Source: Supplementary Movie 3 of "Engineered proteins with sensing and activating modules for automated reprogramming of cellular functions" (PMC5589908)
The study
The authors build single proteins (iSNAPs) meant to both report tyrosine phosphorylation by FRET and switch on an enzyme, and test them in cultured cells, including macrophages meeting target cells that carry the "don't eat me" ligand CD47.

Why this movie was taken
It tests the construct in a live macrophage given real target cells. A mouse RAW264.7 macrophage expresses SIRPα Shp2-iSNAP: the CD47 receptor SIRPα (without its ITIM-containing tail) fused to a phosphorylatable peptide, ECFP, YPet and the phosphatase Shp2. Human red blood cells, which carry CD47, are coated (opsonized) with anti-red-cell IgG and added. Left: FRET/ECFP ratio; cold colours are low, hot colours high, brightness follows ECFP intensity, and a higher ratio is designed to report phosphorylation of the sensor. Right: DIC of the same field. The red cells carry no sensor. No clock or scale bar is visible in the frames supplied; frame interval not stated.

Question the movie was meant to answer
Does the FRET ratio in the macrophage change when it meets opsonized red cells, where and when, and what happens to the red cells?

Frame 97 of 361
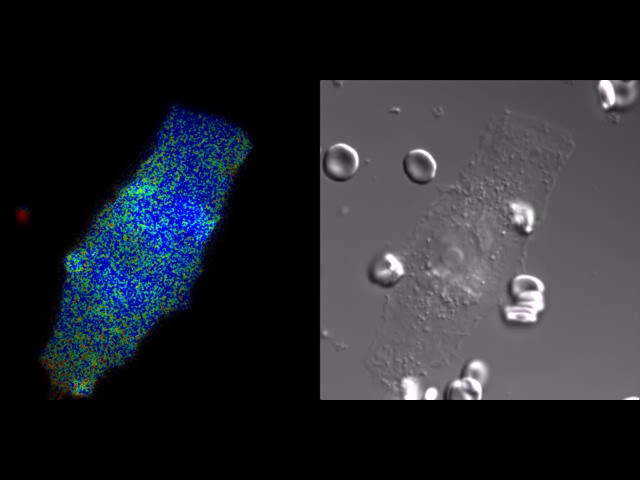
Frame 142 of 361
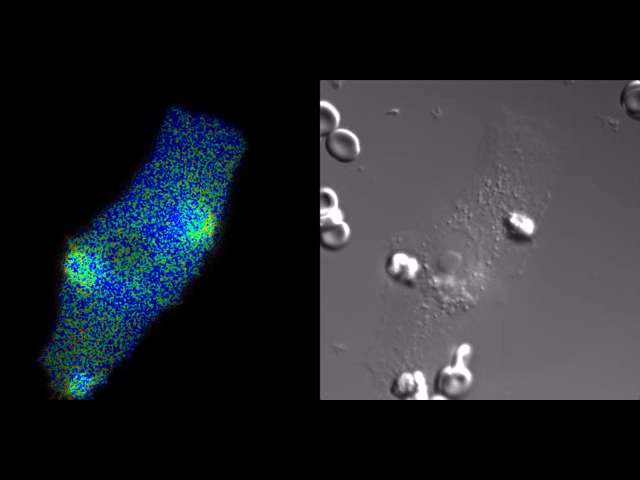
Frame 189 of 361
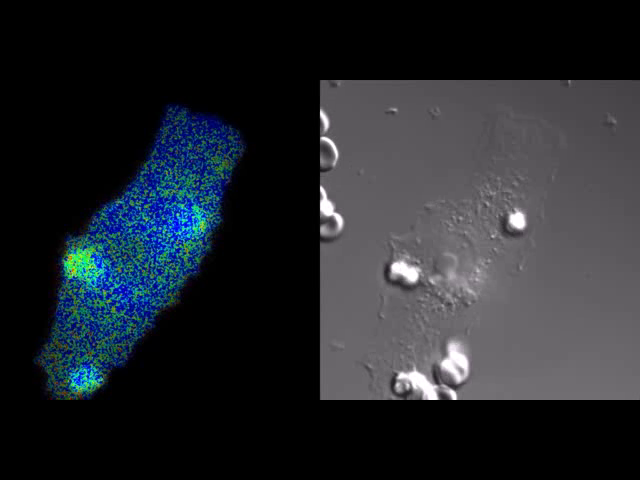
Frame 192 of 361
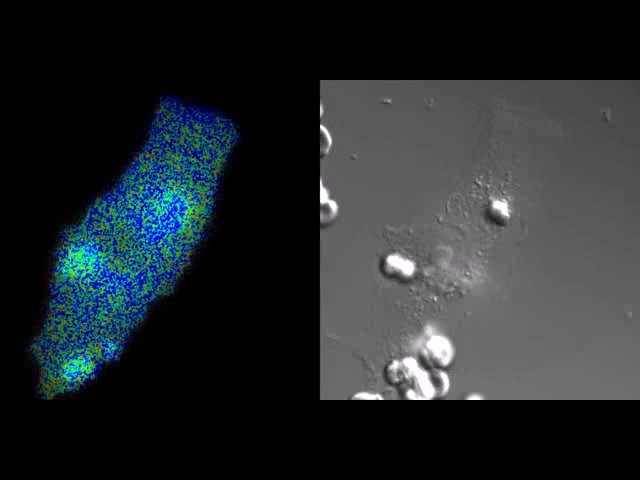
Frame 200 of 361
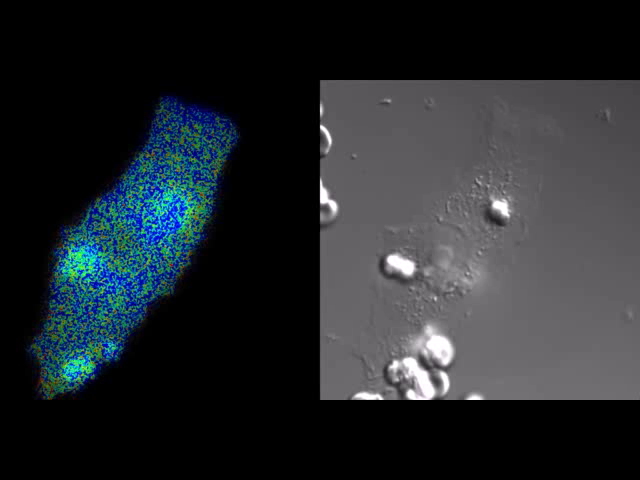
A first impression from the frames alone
Two prey appear to pass through the same ordered sequence at different times, with the change to a smooth sphere following or accompanying a ratio fall. Seen: each prey crumples, its contact ratio rises, and later it turns from a brilliant irregular body into a crisp, smooth, less brilliant sphere. One prey's ratio has faded by about 186-200 before its sphere appears by 206. The other's ratio is high at 299-319 and lower on the outer side by 328, when it takes on the new look. Inference: the loss of DIC brilliance could mark the prey sinking into cytoplasm whose refractive index is closer to its own, making it a possible label-free marker of late uptake linked to net dephosphorylation. There are only two examples, and refocusing could contribute.

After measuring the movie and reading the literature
Swallowed red cells turn smooth as signal fades
Two of two antibody-coated red cells gripped on the flanks of one macrophage go abruptly from a brilliant crumpled shape to a smooth, dimmer ball, near a fall in the local sensor signal, but the timing is clear for only one of them and the paper already reports that the signal ends when swallowing is complete.

A macrophage swallowing an antibody-coated red cell must grip it, squeeze it and close over it. The first reader proposed that two red cells here pass through the same sequence at different times, and that the final change to a smooth, less brilliant sphere follows or accompanies a fall in the sensor ratio. The decisive tests, an inside/outside label, fixed-focus z-stacks and more prey, cannot be run on this file.

Seen: the shape change is real in 2 of 2 side prey. The movie holds 37 distinct images. Between the images at 199 and 209 the right prey goes from a saturated irregular body to a crisp sphere with a small satellite; the left prey's upper lobe becomes a sphere between 319 and 329. Near-saturated pixels fall and stay low. Focus was adjusted near the right event, but the sphere survives later focus changes, and a bystander red cell is unchanged at the left event.

The link to the ratio is clear in 1 of 2. At the right prey the ratio peaks at 159-169 and is at background by 189-199; the sphere follows one or two images later, with sensor still concentrated there. At the left prey the fall at 309-329 exceeds noise at 40 other cell sites, but a larger fall at 189-209 brought no shape change, and the ratio rebounds at 349 after the sphere has formed. A lower contact also loses its ratio excess while its red cells stay brilliant, although that image shifted. A ratio fall is therefore not sufficient for the sphere.

Untested: the cause. The best explanation (about 65%) is completed uptake: the squeezed prey enters the cell, rounds up and loses optical contrast. Partial lysis remains possible. Against a simple story, sensor stays enriched at the left sphere and its second lobe faded earlier. The late cold hole at the right sphere lies below the cell mean; haemoglobin absorption and excluded volume could produce it with 420 nm excitation (inference; filters), so it should not be read as dephosphorylation.

The paper states that the FRET response is transient and returns to basal on complete engulfment, and Fig. 2f shows this very cell with both prey appearances. Fig. 4d, another red-cell experiment, shows no evident switch. Pinched tips, hourglass squeezing and rounding are described in PMC7948798. What is left is a possible label-free time stamp and an order, ratio before shape, from one prey.

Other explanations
1. Refocus only. For: steps at 192-202 bracket the right switch. Against: sphere persists through later focus changes; no matching bystander change at the left switch. About 10% as sole cause; may contribute to brightness.
2. Partial lysis, haemoglobin loss or swelling in the phagosome. For: abrupt loss of contrast, smooth sphere. Against: the right body stays visible for the 15 remaining images and keeps a fluorescence hole. About 20%; not excluded.
3. Late low ratio is optical. Haemoglobin absorbs strongly near 420 nm excitation and around 540 nm (established knowledge; filters 420/20, 475/40, 535/25), and excluded volume dims the spot. For: right spot ends below the cell mean. Against it for the first fall: 169-189 precedes the hole at 229. About 50% for the late hole, 15% for the initial fall.
4. Sensor leaving the membrane. Against for the early right fall: brightness still 1.4-1.5 when ratio is at background.
5. Coincidence of two processes both tied to uptake. Cannot be excluded with two prey.

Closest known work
PMC5589908 (source, opened): same cell; reports return of ratio to basal on complete engulfment and displays both DIC looks; does not describe or time the DIC switch.
PMC7948798 (opened), nearest outside paper: 3D imaging of human red cells taken up by mouse peritoneal macrophages; IgG-coated prey squeezed, tip frequently pinched off; complement-coated prey pass an hourglass stage and the phagosome rounds after passage. Same: shape sequence, satellite, rounding. Differs: confocal labels rather than DIC contrast; no SIRPa FRET sensor.
PMC3335809 and PMC11291910 (opened): live phase-contrast and fluorescence of IgG-erythrocyte uptake in RAW264; passages read do not use prey contrast as a closure marker; PMC11291910 separates inside from outside prey by water lysis.
PMC5586347 (opened): maturation of IgG-RBC phagosomes, fixed markers.
PMC7984381 (opened): review of phagosome measurements; searched words gave no DIC-contrast marker.
Left as new: only the DIC switch as a possible time stamp, and ratio-before-shape in one prey.

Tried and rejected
Refocus as sole cause. Noise as the cause of the ratio falls (windows overlap, so its percentages are not independent p-values). Automated centroid failed on the two-lobed left prey; positions 229-299 were hand-set. Segmented area, solidity and eccentricity of the dim sphere were unreliable (DIC shading splits the body), so no area or swelling claim. Bottom hot-spot tracking jumped between contacts; only fixed-site bud values at 229-249 are used. An earlier pre-contact null had SD 0.064 for ratio level, wider than the left prey's level changes. Movies 2 and 4 were compared by eye; Movie 1 not opened (no prey).

